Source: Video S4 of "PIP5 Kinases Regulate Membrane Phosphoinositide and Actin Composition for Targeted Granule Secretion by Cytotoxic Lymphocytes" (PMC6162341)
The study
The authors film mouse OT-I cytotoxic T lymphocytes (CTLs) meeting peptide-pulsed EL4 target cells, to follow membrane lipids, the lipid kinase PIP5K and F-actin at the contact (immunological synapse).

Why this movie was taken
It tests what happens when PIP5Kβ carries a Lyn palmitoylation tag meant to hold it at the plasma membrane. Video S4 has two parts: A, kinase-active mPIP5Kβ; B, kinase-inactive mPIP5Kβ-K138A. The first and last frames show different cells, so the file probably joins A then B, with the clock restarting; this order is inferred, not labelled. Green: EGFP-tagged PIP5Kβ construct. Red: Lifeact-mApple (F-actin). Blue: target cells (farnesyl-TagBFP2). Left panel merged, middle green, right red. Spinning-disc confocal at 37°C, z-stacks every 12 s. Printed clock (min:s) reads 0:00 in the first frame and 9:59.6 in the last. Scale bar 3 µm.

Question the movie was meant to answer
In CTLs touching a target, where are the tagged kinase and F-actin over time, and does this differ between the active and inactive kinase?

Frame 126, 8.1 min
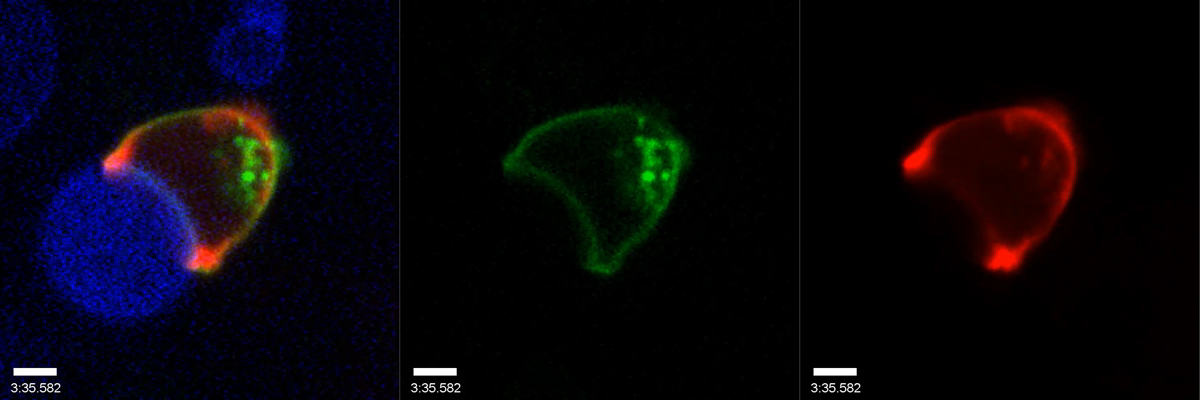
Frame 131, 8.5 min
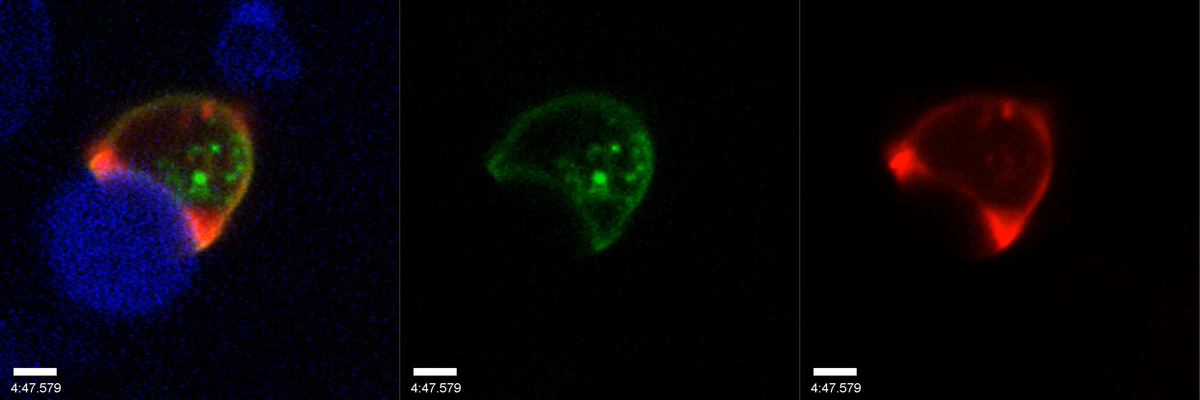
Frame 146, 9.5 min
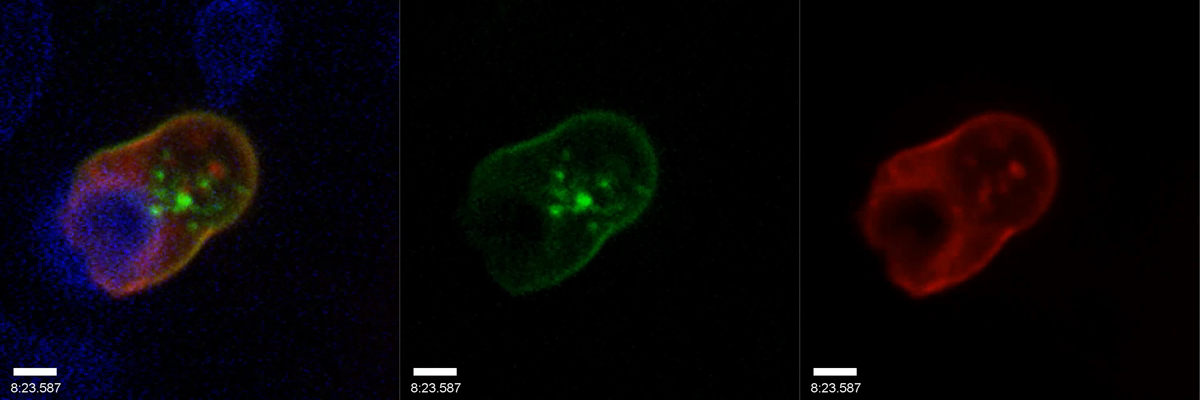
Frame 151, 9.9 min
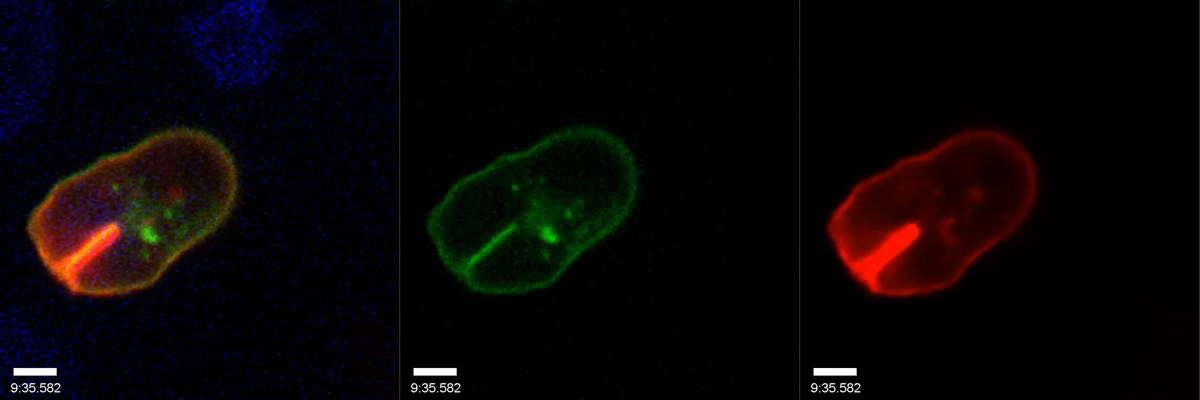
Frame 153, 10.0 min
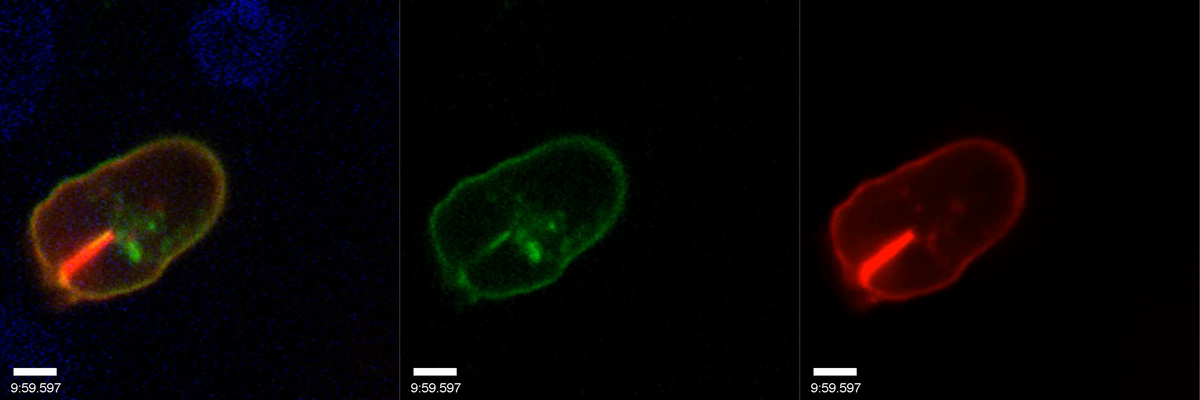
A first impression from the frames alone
Straight Lifeact bar forms within about 48 s along an apparent CTL self-contact seam. Seen: after the two flanges come together, a straight Lifeact bar about 5 µm long runs inward from the notch. A thin K138A line lies within it, and no target signal remains in that plane. Lifeact is far brighter and wider than the ordinary cortex, and stays intense where K138A fades. Inference: the flanges may have met beneath or beside the target and adhered to each other. CTLs carry both LFA-1 and its ligand, so a CTL could form an actin-rich contact with itself. Alternatives are a contractile actomyosin cable in a fold, a thin target process trapped in the cleft, or a tangential view of the cup wall. The display is near saturation, so the enrichment is a lower bound.

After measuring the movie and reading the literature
Killer T cell's front lobes may close together
In one killer T cell, after the target it was wrapping left the imaged plane, a straight actin-rich bar about 5 micrometres long appeared between its front lobes, probably where they had closed against each other; a shorter, briefer slit was seen in 1 of 15 other film clips from the same paper.

The deciding test, a z-stack with an independent membrane dye, cannot be run from this file, and a test for two resolved membranes in this cell failed. What follows is a probable reading of one cell.

A cytotoxic T cell (CTL) spreads an actin-rich rim around its target. In Part B of Video S4 a CTL with the inactive membrane-tethered kinase wraps its target for minutes. At 8:47 its lobes flank the target; at 9:35 the target has mostly left the plane and a straight Lifeact bar runs inward from the notch.

The bar is real: 5-6 µm long, about 1-1.5 µm wide, at least 2.9-3.1 times free cortex, with 92-94% of it clipped. It rests on two independent images. The cell's rim was clipped over the same area earlier, so unusual actin recruitment is not shown.

At 9:35 one kinase line, 0.5 µm wide and 2.2 times cortex, lies inside the bar. Two unresolved membranes would give about two. No target signal is concentrated there. The target's blue falls 82 to 30 to 18 while two neighbours hold roughly steady and one dims. I infer that the lobes closed under or beside the target, about 65%. A tilted view of one wall, about 15%, and a trapped bare target membrane, about 12%, remain.

At 9:59 the kinase line drops to 0.92 times cortex under clipped Lifeact. That matches the first reader's description, but a plane slipping into cortex below the slit explains it as well as kinase loss does; planes are 0.8 µm apart.

I viewed all 406 distinct time points in 16 clips. Besides this cell, 1 of 15 clips shows a slit: in S2D, a CTL with a phosphatidylserine probe has an open loop at 0:53, a slit of about 2.7 µm with 2.15 times cortex signal at 1:19, split into two membranes at 2 inner positions, and none at 1:46. It is shorter, briefer and earlier in contact, and its channels are displaced. It shows that such folds need no K138A; it does not show the same cause.

Adhesion of the cell to itself is untested. The paper's returned text, Figures 2, 4 and 5 and Figure S4 do not report the bar. The nearest opened paper describes CTL protrusions reaching around targets (PMC3936284); the slit between lobes of one CTL is what remains new.

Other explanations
1. Tangential or tilted view of the cup wall under the target, one membrane (about 15%). For: no doublet is resolved, the target leaves the plane, haze above, K138A fades at 9:59, one neighbour dims. Against: at 9:35 the line is 0.5 µm wide, straight, 2.2x cortex, with cell on both sides. Tilt probably contributes at 9:59 even if the cleft is right. 
2. Thin target sheet or process trapped in the slit (about 12%). For: the target was there 48 s before. Against: no blue excess; scaling from the target body, a cytoplasm-filled sheet thicker than about 0.1 µm should show. A bare membrane would not. 
3. Contractile actomyosin cable in a fold as the sole cause (about 5%). For: straightness. Against: no myosin data either way. 
4. Specific self-adhesion with new actin assembly (about 10%, a subset of the best explanation). For: intense Lifeact. Against: rim actin was already clipped; apposition is not adhesion. 
5. Display artefact (under 1%): present in two channels and two time points; clipping affects brightness only.

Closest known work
Nearest opened: PMC3936284 (passages). Same: CTL actin-rich protrusions remain at synapse edges 'reaching out around the target'. Differs: they face the target, not each other. 
PMC4448150 (opened, passages). Same: CTL synapse with central actin loss and perimeter actin-rich lamella. Differs: no self-apposed slit in the passages read. 
PMC8585483 (opened, passages). Same: actin-rich cup closes around a target. Differs: macrophages, complete engulfment, myosin-II role tested. 
PMC7614961 (abstract opening only): macropinocytic cup closure in Dictyostelium. PMC6143661 (abstract opening only): LFA-1/ICAM-1 adhesion between different T cells, not within one. 
Left as new: the face-to-face slit within one CTL beside a target, seen in one K138A cell and, more briefly, one PS-probe cell. No direct match in ten searches of titles and abstracts.

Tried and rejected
K138A-specific effect: not supported; one cell only, and 1 PS-probe cell shows a similar slit. Kinase loss from a standing bar: not separable from a plane change at 9:59. Uniform focus drift: upper and left neighbours hold roughly steady, but the lower-left dims, so only whole-field drift is unlikely. Resolving two membranes in S4B: failed at every position; the same measurement resolved two in S2D at 2 positions. Automated bar searches: the first found frame 153 and S2D but missed 151; the second found all three, but outer rims, ruffles and a bleb neck scored as high or higher, so the count rests on viewing all time points. Lifeact/green ratio: rejected because Lifeact is clipped. S2D Lifeact ratio 5.05: not used, as its channels are displaced and cortex Lifeact is patchy.

